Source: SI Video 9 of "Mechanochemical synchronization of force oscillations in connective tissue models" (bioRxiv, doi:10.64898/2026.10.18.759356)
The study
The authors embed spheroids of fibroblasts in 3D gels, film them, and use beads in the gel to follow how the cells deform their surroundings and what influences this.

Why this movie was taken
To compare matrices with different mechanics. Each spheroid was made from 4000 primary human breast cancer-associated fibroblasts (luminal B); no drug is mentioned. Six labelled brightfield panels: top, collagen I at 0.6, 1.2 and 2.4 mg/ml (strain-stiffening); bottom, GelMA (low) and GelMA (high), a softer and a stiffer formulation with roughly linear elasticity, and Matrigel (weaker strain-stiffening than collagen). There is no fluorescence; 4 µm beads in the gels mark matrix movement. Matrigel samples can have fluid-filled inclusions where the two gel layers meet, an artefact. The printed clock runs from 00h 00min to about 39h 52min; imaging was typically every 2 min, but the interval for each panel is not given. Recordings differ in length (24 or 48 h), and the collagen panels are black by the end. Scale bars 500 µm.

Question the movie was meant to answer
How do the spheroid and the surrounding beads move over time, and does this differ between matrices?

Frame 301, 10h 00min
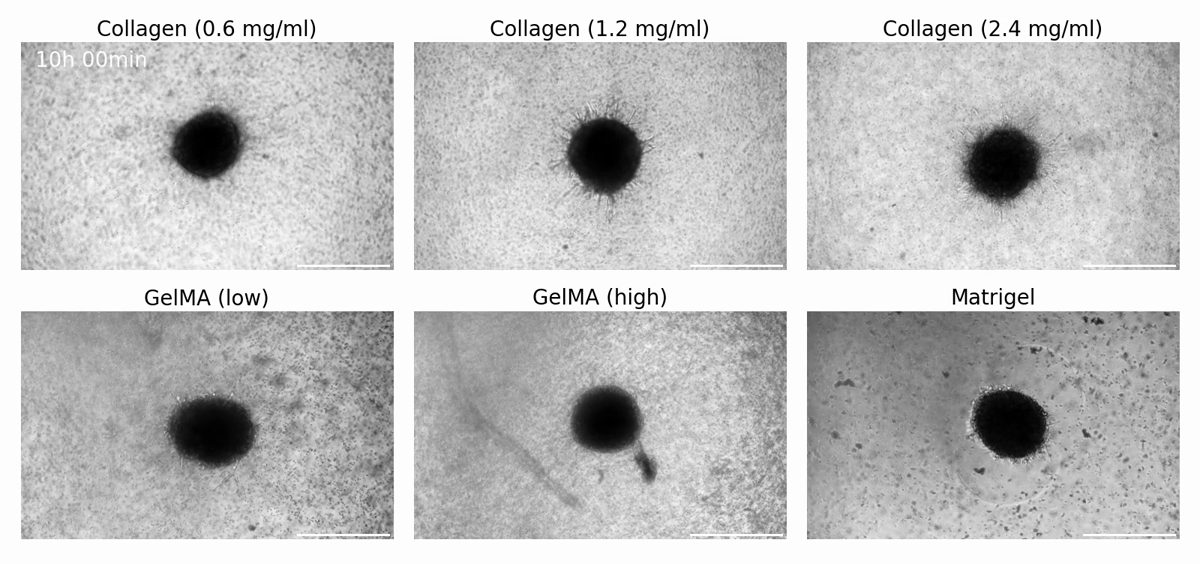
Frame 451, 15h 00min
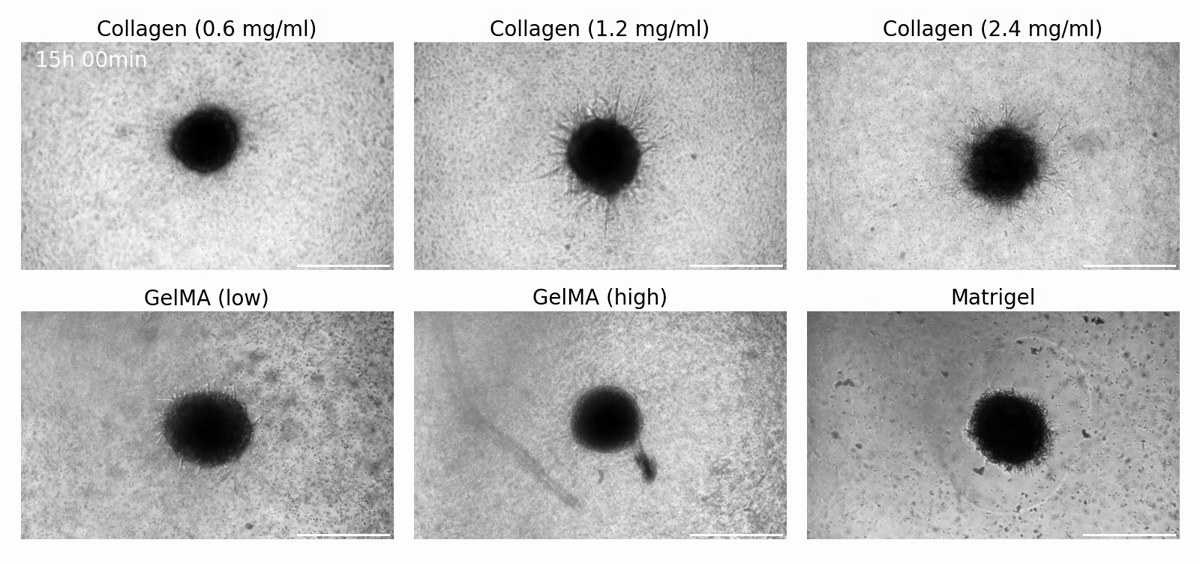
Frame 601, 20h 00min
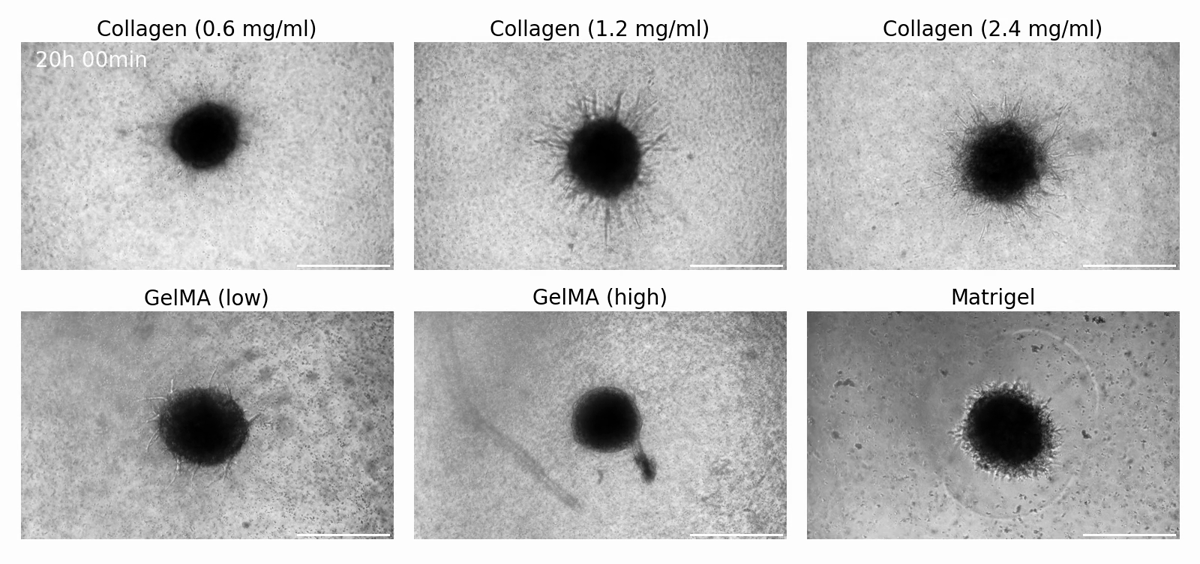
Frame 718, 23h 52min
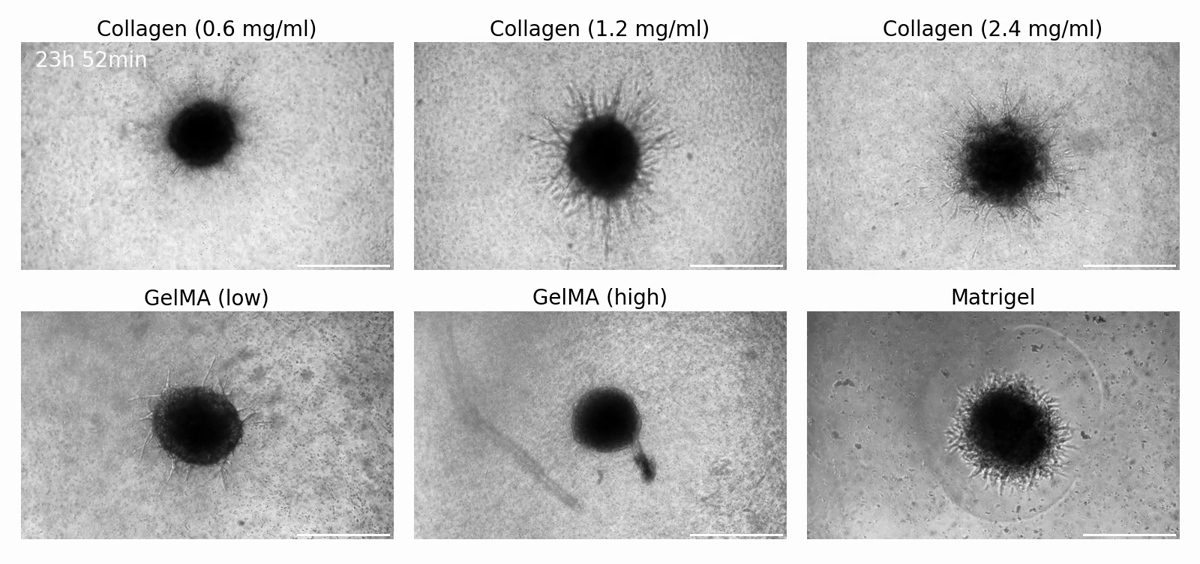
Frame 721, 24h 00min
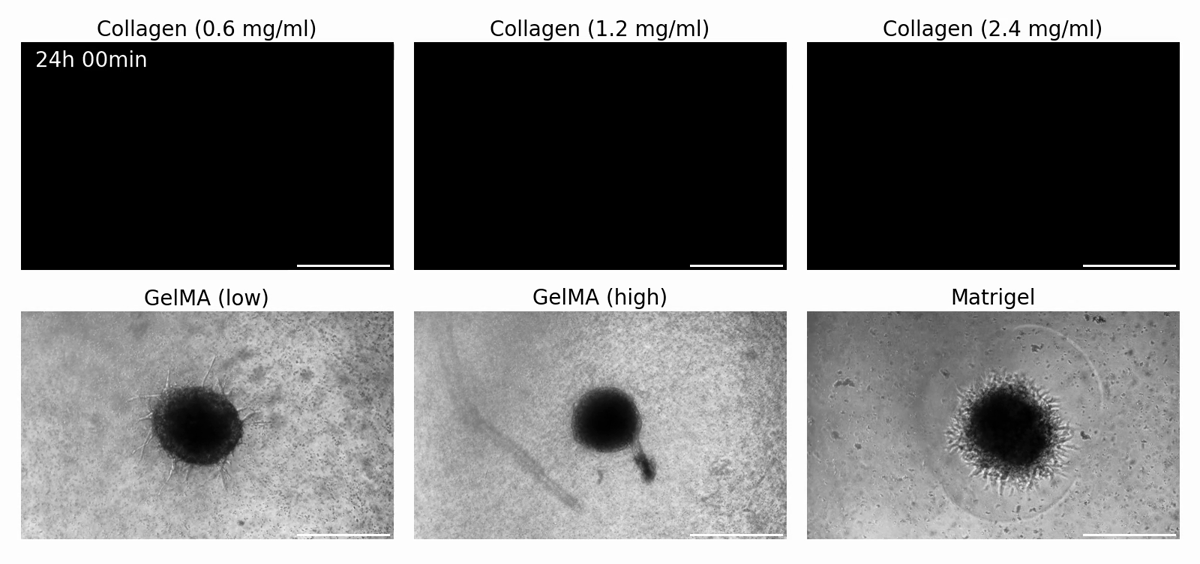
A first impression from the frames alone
Beat period is nearly the same across a fourfold range of collagen concentration, and beat size does not scale with net hauling. Seen: all three collagens beat at about 17–25 min. Recoils are 3–5 µm in 0.6 and 1.2 mg/ml and 1.5–2 µm in 2.4 mg/ml, roughly a twofold difference, while tracked net inflow differs more than tenfold (about 380 versus 30 µm; the tracked particles lay at different distances). Inference: a period insensitive to the gel suggests timing set inside the cells. The pulse probably reads the reversible elastic part of the deformation, and net inflow the irreversible part (fibre slip, compaction). If force per beat is similar or larger in the dense gel, these cells may work hard while looking mechanically quiet.

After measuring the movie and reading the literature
Pulse timing barely changes with collagen concentration
In one movie, three clusters of breast-tumour fibroblasts tugged on their gel about every 22 to 25 minutes whether the collagen was thin or dense, and each recoil differed about twofold although the total amount of gel pulled in differed several-fold.

Fibroblast spheroids in collagen haul the gel inward and every so often let it spring back. The first reader said that the rhythm hardly depends on collagen concentration and that the spring-back does not follow the total haul.

The missing test comes first. No other movie opened has a concentration series, there is one spheroid per gel, and no load was released. Concentration effects and mechanism therefore remain untested.

What is seen is clear. In 3 of 3 collagen panels, between 10 and 24 h, the mean intervals are 24.5, 22.2 and 24.2 min in 0.6, 1.2 and 2.4 mg/ml, not detectably different (p = 0.28). At matched distance the recoils are 4.75, 4.03 and 2.12 µm and the net inflow 126, 48 and 10 µm. Over the whole run the inflow is 335, 171 and 53 µm, sixfold rather than more than tenfold. Panels are uncorrelated, sectors beat together, injected motion is recovered, and stiff GelMA is silent.

The rhythm is already the authors' result: their text and Extended Data Fig. 8 report similar frequencies with slight slowing in dense gel. The same figure counts against an internal clock that ignores the gel, because in liver fibroblasts the interval grows about sixfold over these concentrations.

The comparison of recoil with haul was not found in the paper. The reader took recoil as elastic and haul as irreversible. Strain-stiffening is a simpler rival: with published collagen parameters, equal loads and 12 µN pulses predict recoils of 4.2 and 2.3 µm in 1.2 and 2.4 mg/ml, as seen. But the same calculation predicts too little inflow in 1.2 mg/ml, and in 0.6 mg/ml, outside its range, far too large a recoil. Material in the thinnest gel moved twice the spheroid's radius, which suggests compaction, by inference only.

Replicates at 1.2 mg/ml also speak against a firm ranking. SI Video 1 has a smaller recoil (2.95 µm), twice the late inflow and a longer interval; SI Video 10 beats about every 59 min with smaller recoils. Spread within one concentration matches or exceeds that between concentrations. A shared shortening of the interval at 8-12 h in the three panels did not repeat in SI Video 1.

Closest opened work beyond the source: single myofibroblasts in collagen, whose calcium period changes modestly with concentration. What is left as new is narrow: recoil compared with haul in three spheroids. The test is pulse force per concentration in replicates, then actin disruption to separate elastic from permanent strain.

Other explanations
1. Timing set inside the cells, whatever the gel (reader). For: equal intervals in 3 of 3 panels; in the source, CAF interval falls with passage and time in culture. Against: liver (HSC) spheroids lengthen from about 65 to 120 to 400 min over the same concentrations; pulses are absent or scarce in GelMA and Matrigel; integrin, FAK, Src and Arp2/3 perturbations change frequency. As a gel-independent clock, about 15%; as cell state having more influence than CAF collagen concentration, about 60%.

2. Recoil = elastic, net inflow = irreversible (reader). For: material in 0.6 mg/ml moved 335 µm, twice the initial spheroid radius of 165 µm, more than an elastic gel attached to a contracting sphere should give (inference); collagen bundles irreversibly under cells. Against: growing force in an elastic gel also adds net inflow; the source fits deformations near 1 r0 with an elastic look-up; cyclic weakening is similar across concentrations. Untested. About 45% that it matters in the thinnest gel.

3. Spheroid-to-spheroid variation rather than concentration. For: within 1.2 mg/ml, intervals are 22, 26 and about 59 min and recoils about 4.0, 3.0 and 1-2 µm; SI Video 1 differs from this panel in interval (p = 0.007, +1.4 to +6.5 min) more than the three concentrations differ from each other. SI Video 1 also has twice this panel's net inflow at 10-24 h with a smaller recoil. About 50% that the recoil ranking by concentration would change with replicates.

4. Load-and-release timing. Longer intervals precede bigger beats in 1 of 3 panels (1.2: r = 0.74; 0.6: -0.25; 2.4: 0.01). About 10%.

5. Drift, focus or stage artefact: excluded (uncorrelated panels, quiet GelMA high).

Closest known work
Nearest, opened: the source preprint (PMC13738475, read by DOI and supplement). Same cells, gels and movie; already reports the near-constant interval. Left as new: recoil against net inflow by concentration.

PMC3653915 (passages opened): single rat myofibroblasts in 1.0, 1.5, 2.0, 2.5 mg/ml collagen, calcium periods 100, 93, 86, 132 s. Same question; differs in single cells, calcium, and seconds rather than tens of minutes.

PMC7192581 (passages opened): same laboratory's spheroid force method; only linear stiffness differs between these concentrations; mentions plastic deformation yet good elastic fits. No pulses by concentration in those passages.

PMC5635002 (passages opened): cell traction irreversibly bundles 1.5 mg/ml collagen; no oscillation or concentration series there.

PMC6472805 (not opened, abstract only): dynamic cell forces densify collagen and fibrin irreversibly.

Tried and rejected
Shared stage or focus artefact: rejected. Tracker under-recovery: rejected by injection. Spectral peak as period: not used, broad in 0.6 mg/ml (17-22 min by annulus). A common time course: all three panels had their shortest interval at 8-12 h (18.0, 18.2, 18.7 min), but SI Video 1 had its longest then (36.7 min), so my earlier use of this as support is withdrawn. Equal force from out-of-range fits: replaced by the in-range 200 µN case. A total force for 0.6 or 1.2 mg/ml: not claimed, out of range. First flow script returned nothing.

